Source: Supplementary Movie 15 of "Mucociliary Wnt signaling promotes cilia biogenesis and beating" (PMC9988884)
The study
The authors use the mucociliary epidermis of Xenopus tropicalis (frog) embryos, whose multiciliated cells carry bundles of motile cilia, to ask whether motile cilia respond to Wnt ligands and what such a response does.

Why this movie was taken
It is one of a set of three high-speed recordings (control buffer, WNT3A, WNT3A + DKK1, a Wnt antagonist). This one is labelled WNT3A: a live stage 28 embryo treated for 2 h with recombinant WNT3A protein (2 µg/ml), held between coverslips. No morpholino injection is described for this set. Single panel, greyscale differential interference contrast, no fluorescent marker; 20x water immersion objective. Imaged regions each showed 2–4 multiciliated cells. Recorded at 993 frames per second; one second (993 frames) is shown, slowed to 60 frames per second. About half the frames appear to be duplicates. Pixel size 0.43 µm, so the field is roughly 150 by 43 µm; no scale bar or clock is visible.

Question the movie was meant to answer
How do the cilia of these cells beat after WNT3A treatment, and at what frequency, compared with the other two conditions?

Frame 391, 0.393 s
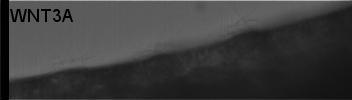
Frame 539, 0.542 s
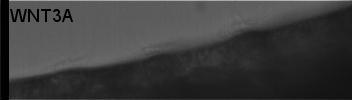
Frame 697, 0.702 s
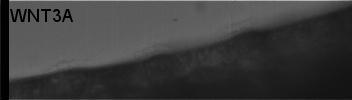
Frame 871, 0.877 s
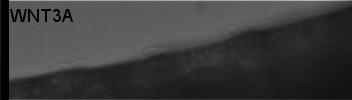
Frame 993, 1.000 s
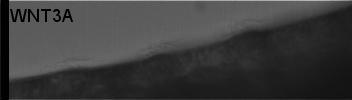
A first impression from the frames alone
The middle cell loses much of its regular beat pattern for about 0.3 s, then partly regains it. The kymograph over this tuft shows clear repeated streaks until about 0.54 s, weak and blurred ones until about 0.83 s, then distinct streaks again from about 0.86 s. Earlier notes found that the tuft's cilia kept moving as much and still returned every 52–56 ms, only less exactly. The lapse seems to begin before the large drifting body enters (about 0.59 s) and outlasts it (about 0.70 s), so optical overlap alone explains it poorly. A possible cause is two groups of cilia within one cell with slightly different rates, which would slip out of phase and later realign. A single cell may therefore not be one fully locked oscillator. Focus, compression and the choice of a single sampling line are alternatives.

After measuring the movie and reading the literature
Cilia tufts drift in and out of step
The cilia on one frog skin cell stopped repeating their movements exactly for about a third of a second while still beating, and 5 of 9 tufts in four other recordings, including a control, did something similar, so this looks like ordinary loose timing among the cilia of one cell.

What cannot be settled comes first: the cause. Single cilia are not resolved and each file lasts 1 s, so noise cannot be separated from mixed subgroups of cilia. One measurement also leans against my reading: only 8% of surrogate recordings have a lapse as long as this one.

The lapse itself is real. In the middle of three tufts on a WNT3A-treated embryo, C-shaped kymograph streaks, one per 55-ms beat, break up after about 0.56 s and return near 0.85-0.9 s on three neighbouring lines. Similarity of the whole tuft to itself one beat later falls from 0.79 at 0.50 s to 0.33 at 0.70 s, then rises to only about 0.45-0.59. Tissue contrast and position do not change. The cilia kept beating: total movement fell by about a third from its peak, while the part at the beat frequency halved. Early similarity was only about 0.54, so the ordered stretch is also an exception.

A large out-of-focus body passes at about 0.62-0.69 s. It may briefly deepen the low, since pasting its signal on another tuft lowers similarity by up to 0.12, but the fall starts earlier and outlasts it. In another movie a body crosses a tuft that has no long lapse, and a control tuft lapses with no visible body.

Is the lapse special? Six of 12 tufts in five movies have one of at least 0.2 s: this one, and 5 of 9 in the other four movies, control included; six have none. The rule was set after seeing this event. Its depth is ordinary: surrogates with the same spectrum dip as low in 69-82% of runs. WNT3A is not needed.

The suggested two groups of different rate are not shown. This tuft has one spectral peak, and its parts share a phase until about 0.6 s and then mostly step together. Groups mixed along the line of sight remain possible.

The broad statement, that one cell is not a fully locked oscillator, fits these tufts but is in print for this tissue (PMC7616087). Orderly then disorderly kymographs at one place were shown in zebrafish nose (PMC9940908). The source paper gives mean frequency per cell only, and the supplementary pages opened show no beat timing. What is left is a small count in single X. tropicalis cells. The authors recorded 2-4 s; longer recordings would be needed.

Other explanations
1. Two groups in one cell with slightly different rates (about 15%). For: the fundamental reaches a minimum with a phase step of about 0.4 cycle at 0.65-0.72 s, as superposed rates can give; 5 of the 9 tufts in a check have a second peak within 10-25 Hz (e.g. control middle 16.9 and 18.8 Hz). Against: this tuft has one peak, 17.5 Hz. Its blocks keep a common phase to about 0.15 cycle from 0.4 to 0.6 s, then most step by a similar +0.2 to +0.45 cycle (modulo one), so no two patches steadily separate. Groups mixed along the line of sight are untested.
2. Drifting body, optical (about 2%). It darkens the water from about 0.62 s and leaves this tuft by about 0.69 s. Similarity is already 0.59 at 0.55 s (window ends 0.59 s). Spatial high-pass leaves the lapse (0.31 at 0.70 s). Against me: pasting the body's signal onto the left tuft did lower its similarity, 0.56 to 0.44 at 0.65 s and 0.50 to 0.43 at 0.70 s, so it may deepen the low briefly.
3. Drifting body, mechanical (about 4%). For: the phase step falls near its passage. Against, newly tested: a body crosses the second beta-catenin-morphant tuft at 0.78-0.82 s, which has no long lapse, and no body is visible during the control lapse of 0.29-0.56 s. The automatic detector put the known body at 0.65 s but only at z = 6.6, below its threshold, so a negative from it alone is weak.
4. Focus, compression or line choice (about 3%): flat contrast, zero drift, whole-tuft measure agrees.
5. WNT3A effect (about 1%): lapses occur in control-buffer and DKK1 movies.

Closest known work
PMC9940908 (passages opened), zebrafish nose, nearest: kymographs at one location, orderly at one time and disorderly at another; waves 'not stable over time'. Same: intermittent order while beating continues. Differs: dense carpet of many cells, not one isolated cell.
PMC7616087 (passages opened), Xenopus laevis epidermis: cilia within one multiciliated cell 'are not in phase'; a bundle contributes as about 50-60 of about 100 cilia, owing to phase shifts. Same tissue; does not follow lapses in time in the passages read.
PMC3973360 (passages opened), Chlamydomonas: stochastic phase slips of two flagella over several beats, then relocking.
PMC11870595 (passages opened), mouse ventricle: lost synchrony within individual slow-beating cells; an area property, not a brief lapse.
PMC9680496 (passages opened), review: nothing on brief lapses in the passages read.
Left as new: only a time-resolved count of such lapses in single X. tropicalis cells (6 of 12 tufts).

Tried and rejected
Rejected: artefact of one sampling line; focus or drift; duplicated frames among those kept; passing body as the main cause; depth of the lapse beyond a stationary process with the same spectrum; two separate patches steadily drifting apart; WNT3A specificity.
Not rejected: the duration is borderline against surrogates (0.08).
Not possible here: recordings of many seconds; resolving single cilia.
Discarded: the left-tuft grid in a check (surface fit failed); values near 0 and 1 s; the single-template order parameter as proof, as it depends on the template window. The 75% and 0.2-s rule was chosen after seeing this lapse, so counts are descriptive.

